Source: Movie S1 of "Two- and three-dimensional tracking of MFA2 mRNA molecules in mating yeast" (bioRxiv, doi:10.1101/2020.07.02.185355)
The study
The authors film fluorescently labelled mRNA granules in living budding yeast (Saccharomyces cerevisiae) treated with the mating pheromone alpha-factor, which makes the cell grow a protrusion called a shmoo. They track single granules in 2D and 3D. MFA2 mRNA encodes the pheromone a-factor.

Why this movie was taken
It is part of the basic 3D description of MFA2 granules in wild-type cells (strain ySA056) after 2 h in 3 nM alpha-factor. MFA2 mRNA carries 16 U1A-binding sites and is bound by U1A-GFP, so bright spots, shown in greyscale, are granules of labelled mRNA. Single panel with one cell; the paper places the developing shmoo at its upper right. Each frame combines a z-stack (6 planes, 0.5 µm apart), taken about every 4 s for 97.9 s. The clock is at bottom left; scale bar 3 µm. Coloured line segments are a software-drawn track of one chosen granule; their colours follow the time bar at bottom right.

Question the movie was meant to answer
How do individual MFA2 mRNA granules move within the cell over time, and do they differ from one another?

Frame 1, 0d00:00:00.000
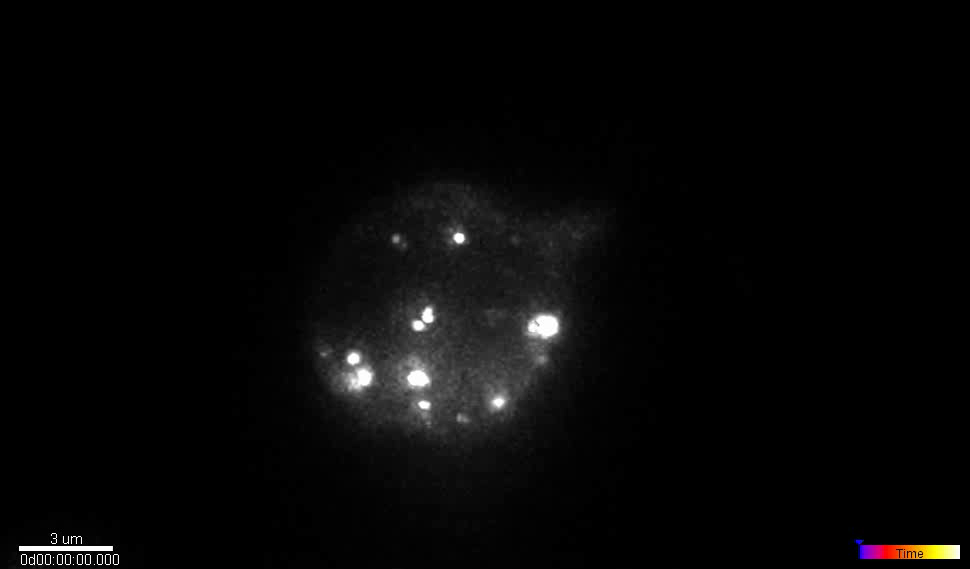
This is a budding yeast cell of the a mating type, which makes the pheromone a-factor and has been answering its partner's pheromone, alpha-factor, for 2 h. Receptor signalling through a G protein and a MAP kinase cascade induces mating genes, including MFA2, and polarises actin and secretion so that the cell grows a shmoo toward a mate. MFA2 mRNA carries many U1A-GFP molecules, and transcripts packed together with proteins show up as bright granules. In earlier work, such granules shared components with P-bodies and moved toward the shmoo, where local translation could supply a-factor for mating. The movie asks whether each granule diffuses, is confined or is transported, and whether all behave alike.

At the start, the cell holds roughly a dozen granules of very unequal brightness, so they probably carry different numbers of transcripts. The brightest sits at the cell's flank below the shmoo base, with a smaller one touching it; others lie in pairs or clusters in the cell body, though granules at different depths can overlap in this projection. The shmoo shows only faint haze, probably unbound U1A-GFP or dispersed mRNA, and no bright granule. MFA2 mRNA is therefore not concentrated at the tip now. Motion cannot yet be judged.

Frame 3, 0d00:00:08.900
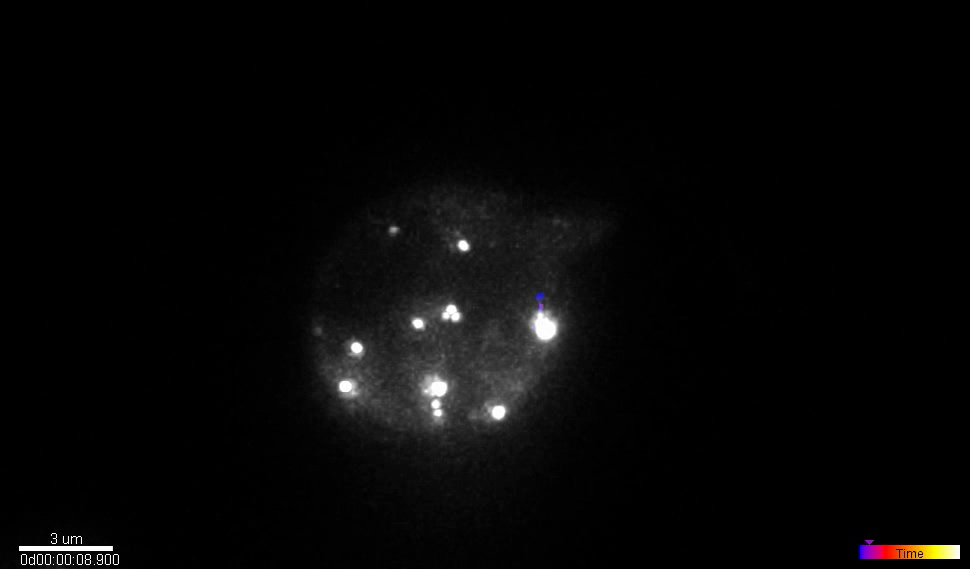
Over 8.9 s the granules already behave differently from one another. The brightest stays at the flank, within about 0.1 µm, as if tethered or slowed by its size. Most others shift about 0.3 µm, while the central doublet and the bright granule below it appear to move about 0.7 µm, if I have matched them correctly. Directions are mixed, so the cell itself is not drifting; Brownian motion in crowded cytoplasm, perhaps helped by active stirring, would suffice.

Close neighbours also rearrange: the pair on the side away from the shmoo separates, and the central doublet leaves its partner and now shows three spots. These granules were probably neighbours rather than fused bodies, though a fast granule caught in successive z-planes could also appear as several spots.

The tracked granule's path starts at the brightest granule and runs roughly 1 µm toward the shmoo base, with the marker at that far end. It was probably the small spot that touched the brightest one at the start, although no clear spot shows at the marker and contact in depth is unproven. No bright granule has entered the shmoo.

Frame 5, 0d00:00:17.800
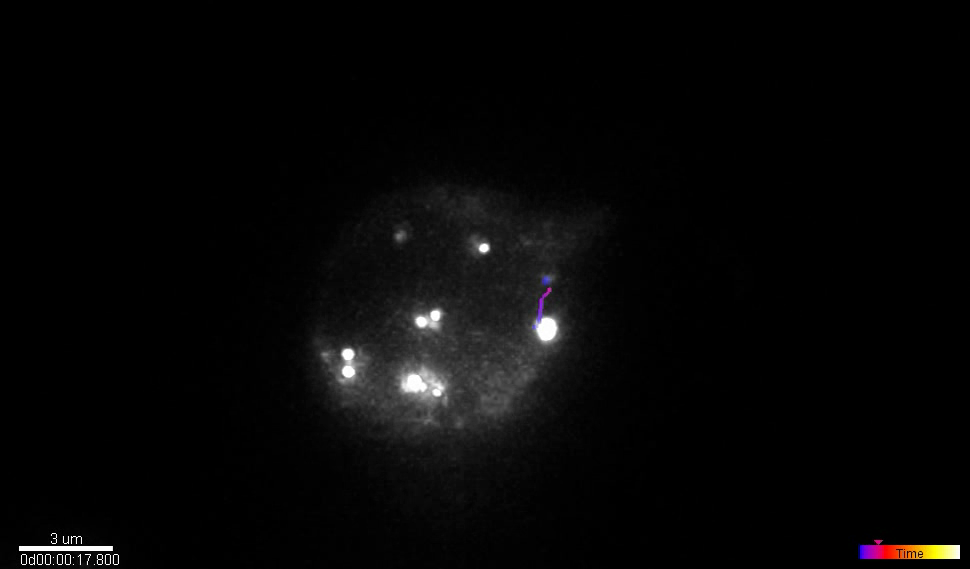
The granules keep moving independently, and the tracked one goes on toward the shmoo base. A dim spot now lies at its marker, and it has moved about 1.5 µm in under 18 s, while the brightest granule has stayed within 0.1 µm. That is consistent with a small granule leaving a tethered one. The net speed, below 0.1 µm/s, could reflect diffusion or interrupted actin-based transport by a myosin.

Elsewhere, the pair on the side away from the shmoo closes from about 1.3 to 0.6 µm, and the central group returns beside its partner, now as one main spot with haze. Such reversals favour encounters in a crowded cytoplasm over stable fusion. A granule near the top moves about 0.7 µm toward the shmoo side, whereas the large lower one appears to shift 0.8 µm away. The granule low on the shmoo side is gone, leaving haze, so it probably left the imaged depth.

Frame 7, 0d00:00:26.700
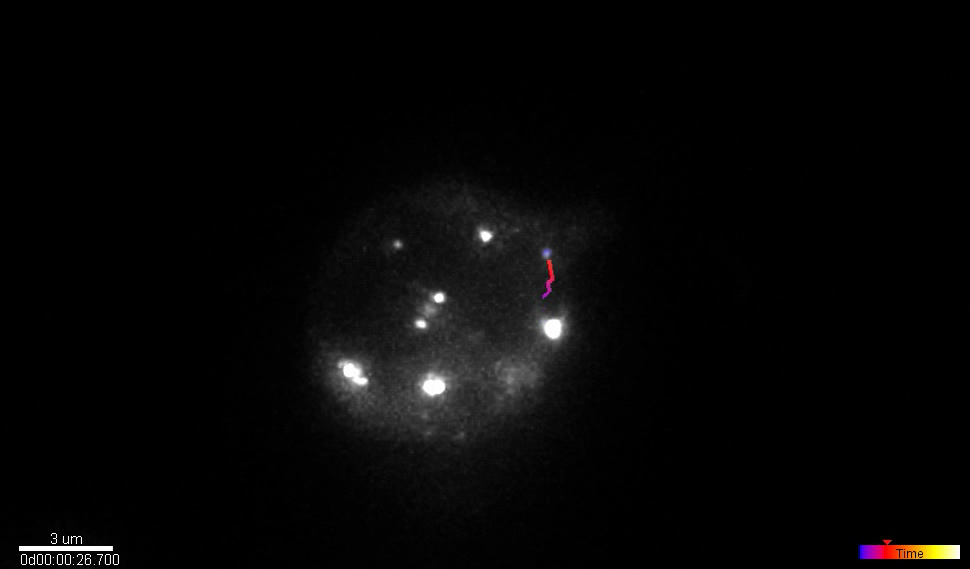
The tracked granule keeps going the same way, has reached the base of the shmoo and is now plainly visible at the end of its path. It has covered another 0.9 µm in 8.9 s, for about 2.4 µm in all. Net displacement grows almost in proportion to time, whereas diffusion would tend to flatten the curve and turn the path back. This strengthens the case for directed transport, probably by a myosin on actin cables pointing at the shmoo; in budding cells, P-bodies need the Myo4 transport machinery to reach the daughter [PMC4053424]. One short track in projection still cannot exclude a lucky random walk or cytoplasmic flow.

The other granules do not share this persistence. The large lower granule appears to swing about 0.7 µm back toward the shmoo side, reversing its last move, and now overlaps its small neighbour. The central pair opens from 0.5 to 1 µm, while the pair on the far side shifts and now touches. The brightest granule moves only about 0.2 µm, so it looks confined rather than strictly fixed.

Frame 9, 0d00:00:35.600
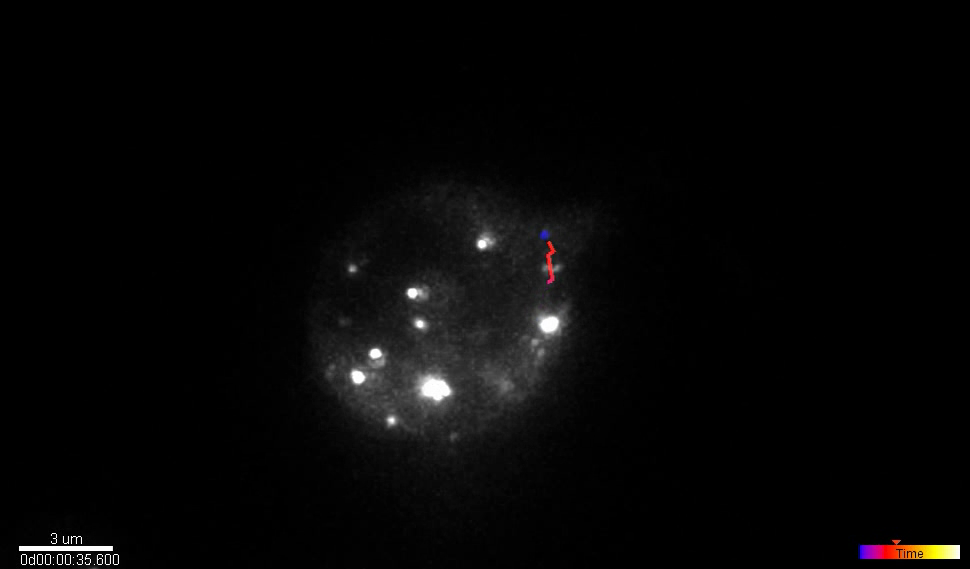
The track keeps its general heading but slows, advancing about 0.6 µm in 8.9 s after 0.9 µm before. Its newest path steps sideways before going on, and it skirts the shmoo base rather than turning toward the tip. Pauses on actin cables or ordinary diffusion would both fit, so the case for tip-directed transport is weaker than I put it. No granule can be seen at the marker now, and the only dim spot nearby lies about 1.1 µm back along the path. The granule may have dimmed or left the imaged depth, or it may be that spot, having turned back.

Elsewhere, the touching pair on the far side separates to about 0.9 µm, again favouring loose encounters over fusion. One central granule moves about 0.8 µm while its partner hardly shifts, so neighbours do not share one flow. The large lower granule stays in place but becomes broader and lobed, probably because several granules cluster there or overlap in depth. A granule appears near the lower edge, perhaps from another depth. The brightest remains confined, within about 0.2 µm.

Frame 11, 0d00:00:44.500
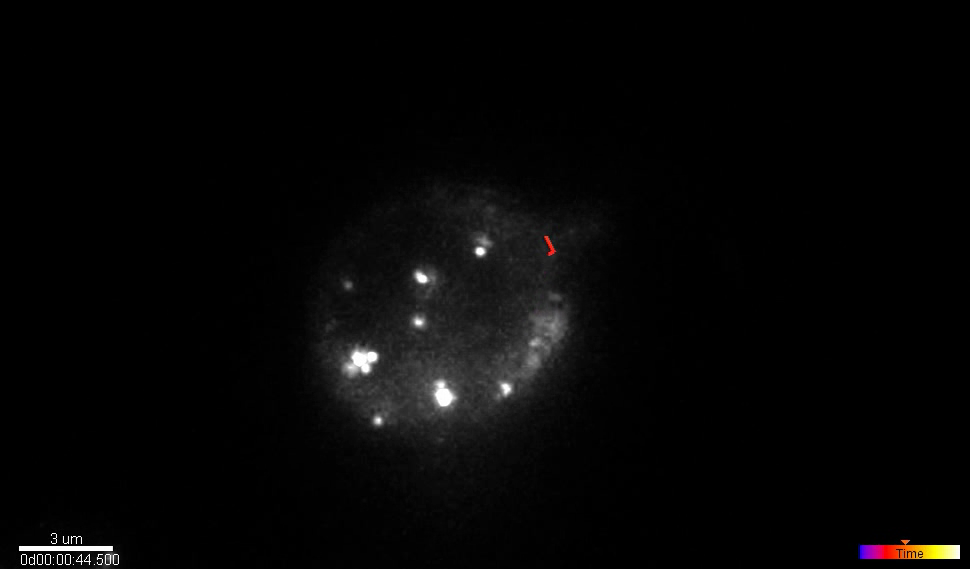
The brightest granule, which had stayed nearly fixed at the flank for 36 s, is gone from its site, so its confinement was temporary and my "tethered" reading was too strong. Only diffuse signal remains there, so it probably moved out of the imaged depth, since the stack spans less than the whole cell; sudden disassembly is less likely. A granule appears low on the shmoo side, about 2.5 µm away. It is dimmer and sits where haze lay before, so it more likely came back into depth than travelled from the flank.

The tracked granule's track has stopped, with no clear spot at its end. It probably faded or left the imaged depth, so delivery to the tip remains unproven, and the shmoo still holds no bright granule.

The far-side pair has gathered into a cluster of several spots, while the large lower granule now resolves into a compact body with a small neighbour. The upper central granule moves about 0.6 µm as its partner stays put.

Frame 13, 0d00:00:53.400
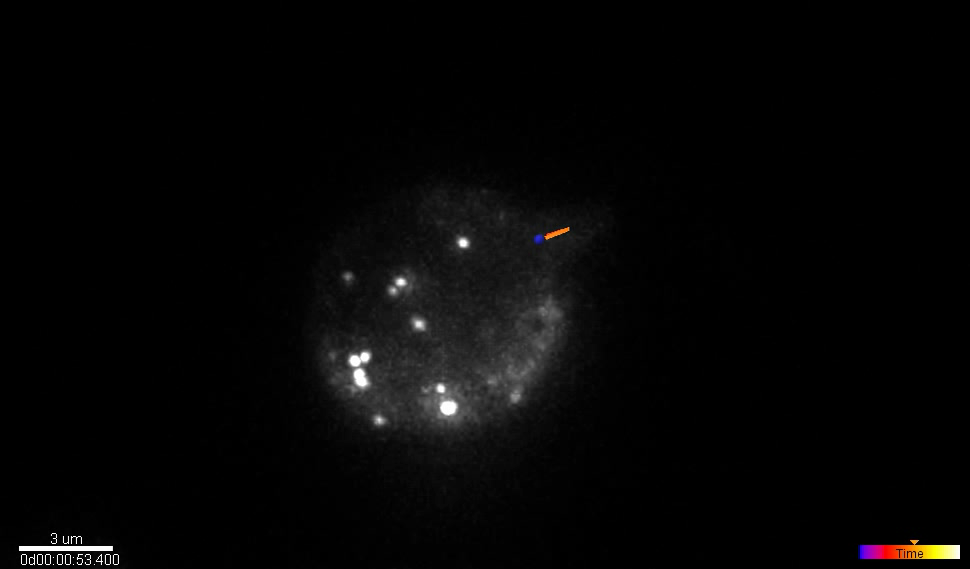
A tracked granule is again marked at the shmoo base, but whether it is the one followed earlier is unproven. No position was assigned at the previous view, and no line joins the old end to the new start, about 0.8 µm farther into the base of the shmoo. From there the new path runs about 1 µm back, leaving the marker near the shmoo base on the cell-body side. If it is the same granule, it had entered the protrusion's base and come out again without being retained. That suits diffusion, or brief transport with detachment, better than steady myosin transport, although no spot lies under the marker to verify the path.

Elsewhere, the far-side cluster opens into four distinct granules, and the elongated upper central spot moves about 0.7 µm and resolves into two, so these groupings are loose or only overlapping in depth. The lower central granule hardly moves, while the top one shifts about 0.65 µm away from the shmoo. The large lower granule separates from its small neighbour. The granule low on the shmoo side dims and blurs, perhaps nearing the edge of the imaged depth; the brightest flank granule has not returned.

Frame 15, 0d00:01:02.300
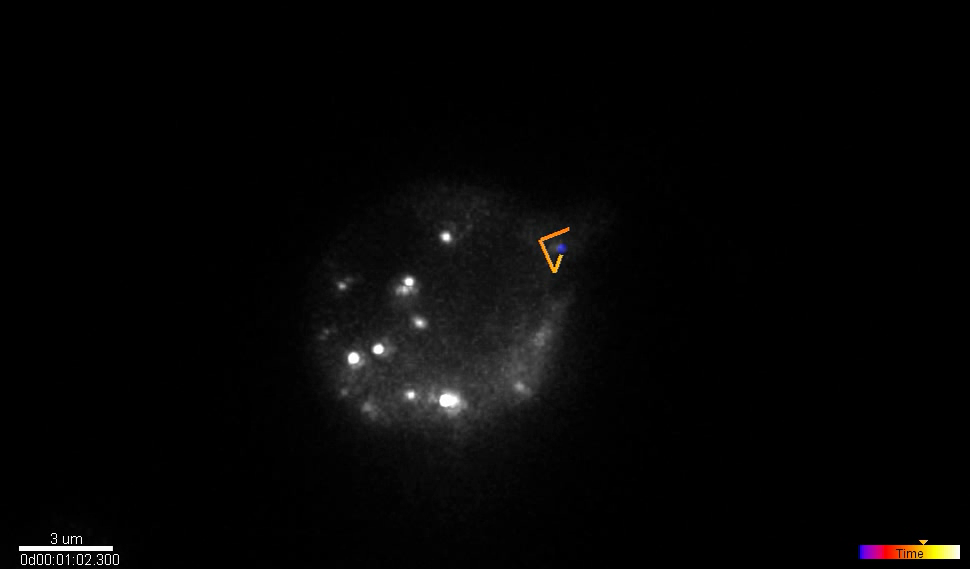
The tracked granule is wandering around the shmoo base rather than travelling toward the tip. It moves about 1.1 µm down the flank toward the cell body, then turns sharply and returns about 0.8 µm, ending only about 0.8 µm from where it started. Now a faint glow lies beside the marker, giving the path some support. Such turns favour diffusion within this region, perhaps broken by short transport runs, and further weaken steady myosin-driven delivery. In budding cells, P-bodies similarly hover near the bud site, with slowed motion that depends on Myo4 and She2 [PMC4053424], so local capture is another possibility here.

The far-side group of four now shows two bright granules about 0.9 µm apart. The others probably left the imaged depth or overlap these two, since fusion cannot be told from overlap here. The large lower granule shifts only about 0.2 µm but becomes lobed, while its small neighbour either moved about 1 µm away or joined it. The top granule moves another 0.6 µm away from the shmoo, whereas the lower central one stays put, so mobility still differs between granules. The dim spot low on the shmoo side persists, so it is still at least partly within depth.

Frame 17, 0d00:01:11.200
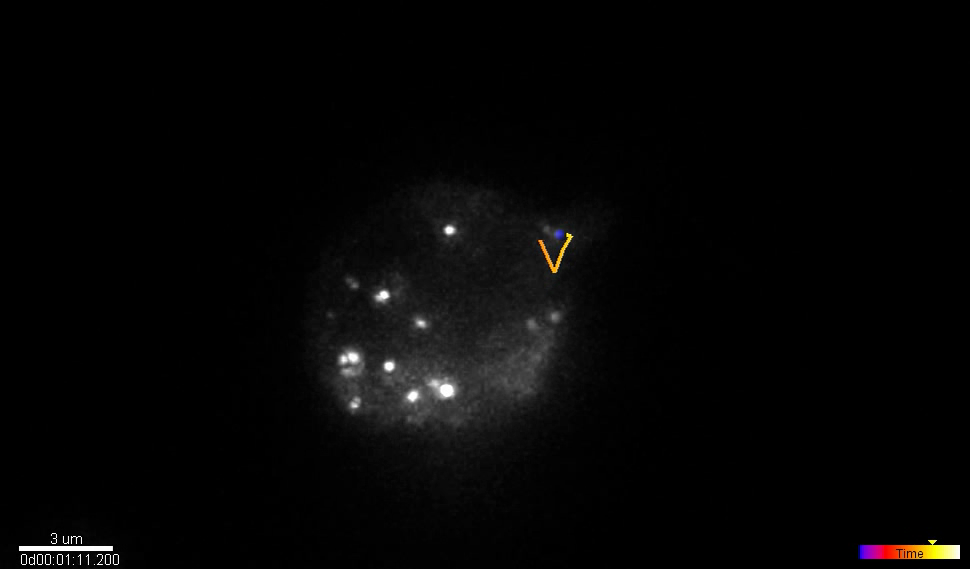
The tracked granule is still exploring the shmoo base without being delivered to the tip. Its path goes on about 0.5 µm toward the shmoo, then turns back about 0.4 µm, leaving the marker about 0.45 µm from its last position. A dim spot shows at the marker and another close beside it, so the software had more than one candidate to follow. Repeated reversals fit diffusion in a limited region better than sustained myosin transport, though short runs remain possible.

In the cell body, the upper central granule and its dimmer companion shift about 0.9 µm together, so these two may be physically linked or carried by the same local flow. The lower central granule stays put, again showing that mobility is local. The far-side granule has a close bright neighbour again and dim signal below, supporting overlap or movement in depth over fusion. Its former partner moves about 0.65 µm away.

The spot low on the shmoo side is gone, and two dim ones appear higher along that flank, probably entering from another depth; neither can be identified as the lost brightest granule.

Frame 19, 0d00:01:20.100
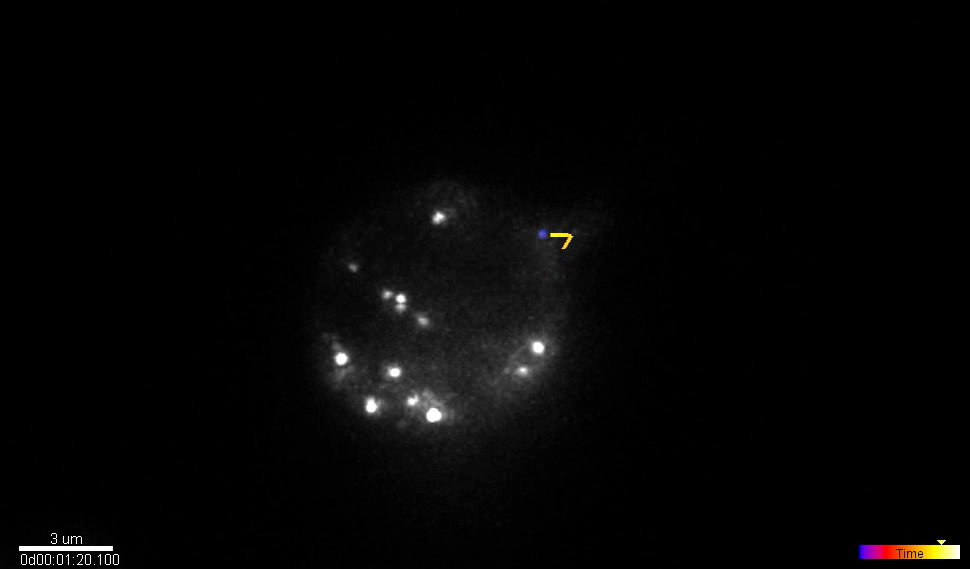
Two granules now stand out on the flank below the shmoo, one bright and one dimmer, where only faint spots lay 0.8 to 1.5 µm away. Their brightening probably reflects movement into the imaged depth, since new assembly in 8.9 s is less likely. The bright one could be the lost brightest granule, but its identity is unproven.

The large lower granule moves about 0.9 µm toward the cell edge while its smaller neighbour shifts under 0.2 µm, so brightness alone does not set mobility; local crowding or brief tethering probably matters too. The upper central granule advances about 0.6 µm and appears to separate from its dimmer companion, with a third spot beside it, so any physical link between them is uncertain. The lower central granule again stays put.

The tracked granule moves about 0.55 µm from the shmoo side toward the cell body. A compact dim spot now shows at the marker, so this stretch follows a real granule, and its retreat argues against sustained delivery to the tip.

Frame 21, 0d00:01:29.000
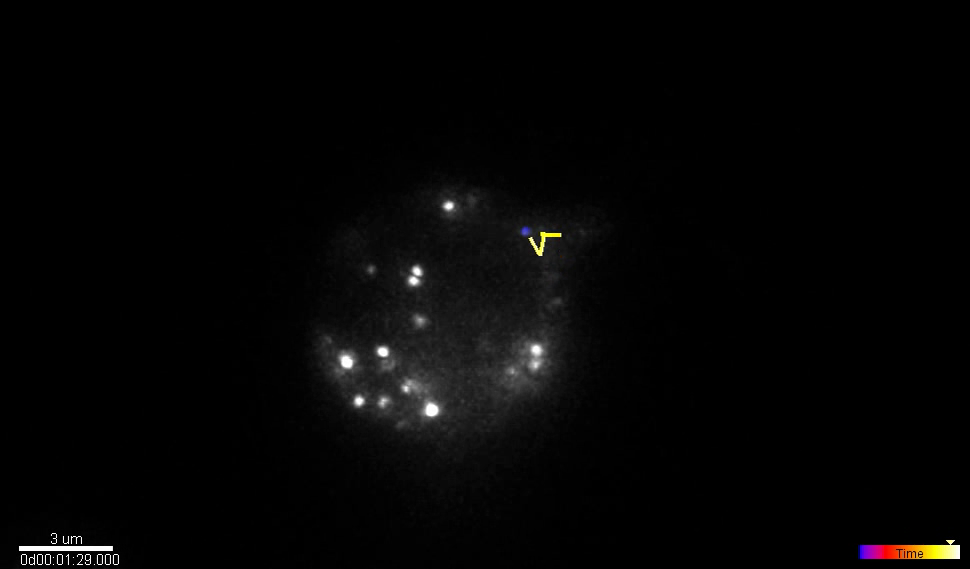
The central granules again show that mobility is set locally: the upper bright one and a close neighbour both move about 1 µm toward the upper cell edge, while the lower central granule, about 0.8 µm from that neighbour before, shifts only 0.1 µm. The movers stay about 0.3 µm apart, so a physical link or a shared local flow remains possible. However, the neighbour's identity is uncertain, and one fast granule caught in successive z-planes could look like two.

The large lower granule, which had just moved 0.9 µm, now shifts under 0.2 µm, so one granule can alternate between mobile and confined states, probably as local crowding or tethering changes. The bright flank granule stays within 0.1 µm, as the lost brightest one did, but that does not prove identity; its dimmer neighbour appears to move about 0.5 µm closer.

The tracked granule detours sharply and ends about 0.5 µm farther into the cell body. A dim spot again shows at the marker, so a real granule is still wandering at the shmoo base, moving away from the tip rather than toward it.

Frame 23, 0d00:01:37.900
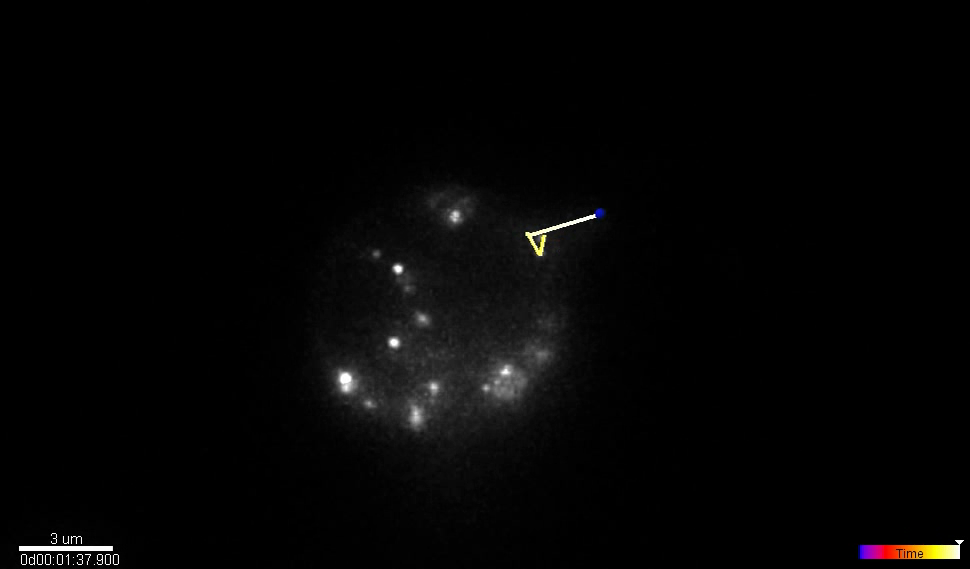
The tracked granule's reported arrival in the shmoo is not supported by a visible granule. In the final interval the marker jumps about 2.5 µm from the shmoo base into the protrusion, the longest move of the track, and ends near its faint outer edge. The straight segment implies about 0.3 µm/s over 8.9 s, or about 0.55 µm/s if made in one 4.5 s step, which could suit a brief myosin-driven run along actin after local wandering. Yet no spot shows at the marker, unlike the two previous positions, and a faint glow remains at the shmoo base about 0.8 µm from the last one. The granule may have stayed there while the software linked to something else, and retention at the tip is untested.

The other granules do not follow. The lower central one again shifts only 0.1 µm, whereas the upper central bright one moves about 0.6 µm and its neighbour fades to dim spots. The bright flank granule leaves its site; a broad haze with a small spot now lies about 1.2 µm away, probably granules out of focus. The large lower granule moves about 0.5 µm, dims and elongates. Mobility thus stays heterogeneous and intermittent, with most bright granules still in the cell body.

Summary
In this alpha-factor-treated a cell, U1A-GFP marks MFA2 mRNA packed into granules, whose mRNA encodes a-factor. Polarised actin and secretion build the shmoo and could guide granules toward it. At 0 s about a dozen granules of unequal brightness lie in the cell body, with only haze in the shmoo.

The tracked dim granule runs about 2.4 µm from the brightest granule to the shmoo base by 26.7 s. By 35.6 s no spot supports its marker, and the track then breaks. A new piece, not joined to the first, is present by 53.4 s and wanders there with sharp reversals; dim spots support it from 62.3 to 89 s. At 97.9 s the marker lies in the protrusion after a 2.5 µm jump, but no granule is visible under it, so delivery is unproven.

The brightest granule stays at the flank until 35.6 s and is gone by 44.5 s, probably out of depth. Far-side granules gather and separate throughout. Most bright granules remain in the cell body at the end. Local crowding, tethering and perhaps brief actin-based transport would explain this mixture; the movie does not identify the mechanism.

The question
The movie answers partly. Granules do differ. In every sampled frame a granule occupies nearly the same lower central site, within about 0.25 µm, while its upper central neighbours shift by up to 1 µm between sampled frames. Single granules also seem to switch states: the large lower one moves 0.9 µm by 80.1 s, then under 0.2 µm by 89 s. Movement is therefore mixed and intermittent.

How they move is less clear. The early run (0–26.7 s) suggests directed motion, but the reversals from 53.4 to 89 s suggest diffusion or corralling; the final jump carries little weight. In budding cells, P-bodies also diffuse, hover near the bud site and move into the daughter, the last two with help from Myo4 [PMC4053424]. Two track pieces that may not be one granule, a new view only every 8.9 s, projection, fading of total fluorescence by about a third and losses in depth prevent classification.

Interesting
First, granules almost never occupy a region about 2.6 µm across between the cell centre and shmoo base, and the early track skirts its edge. Its haze is about half that of the lower cytoplasm, yet twice that of the upper far side, where granules do occur, so a thin or unsampled part of the cell is an unlikely cause. The nucleus or a vacuole may exclude granules, and diffusion along a narrow cytoplasmic corridor could then look directed. The avoidance is fairly clear; its cause is a guess. Vacuolar and nuclear markers would test it, as would comparing tracks after latrunculin.

Second, the lower central granule holds its site for 98 s. It could be bound to an organelle or, speculatively, be a nuclear transcription site. I am fairly confident of the occupied site, less so that one granule stays there. Faster 3D tracking with nuclear and ER markers, plus labelling of the MFA2 locus, would distinguish these.

Third, far-side granules repeatedly touch and separate without visible lasting merger. They may resist coalescence or be trapped in a crowded pocket. Confidence is moderate because overlap in depth looks similar. Two-colour granules, full-depth imaging and P-body markers could test exchange and fusion.

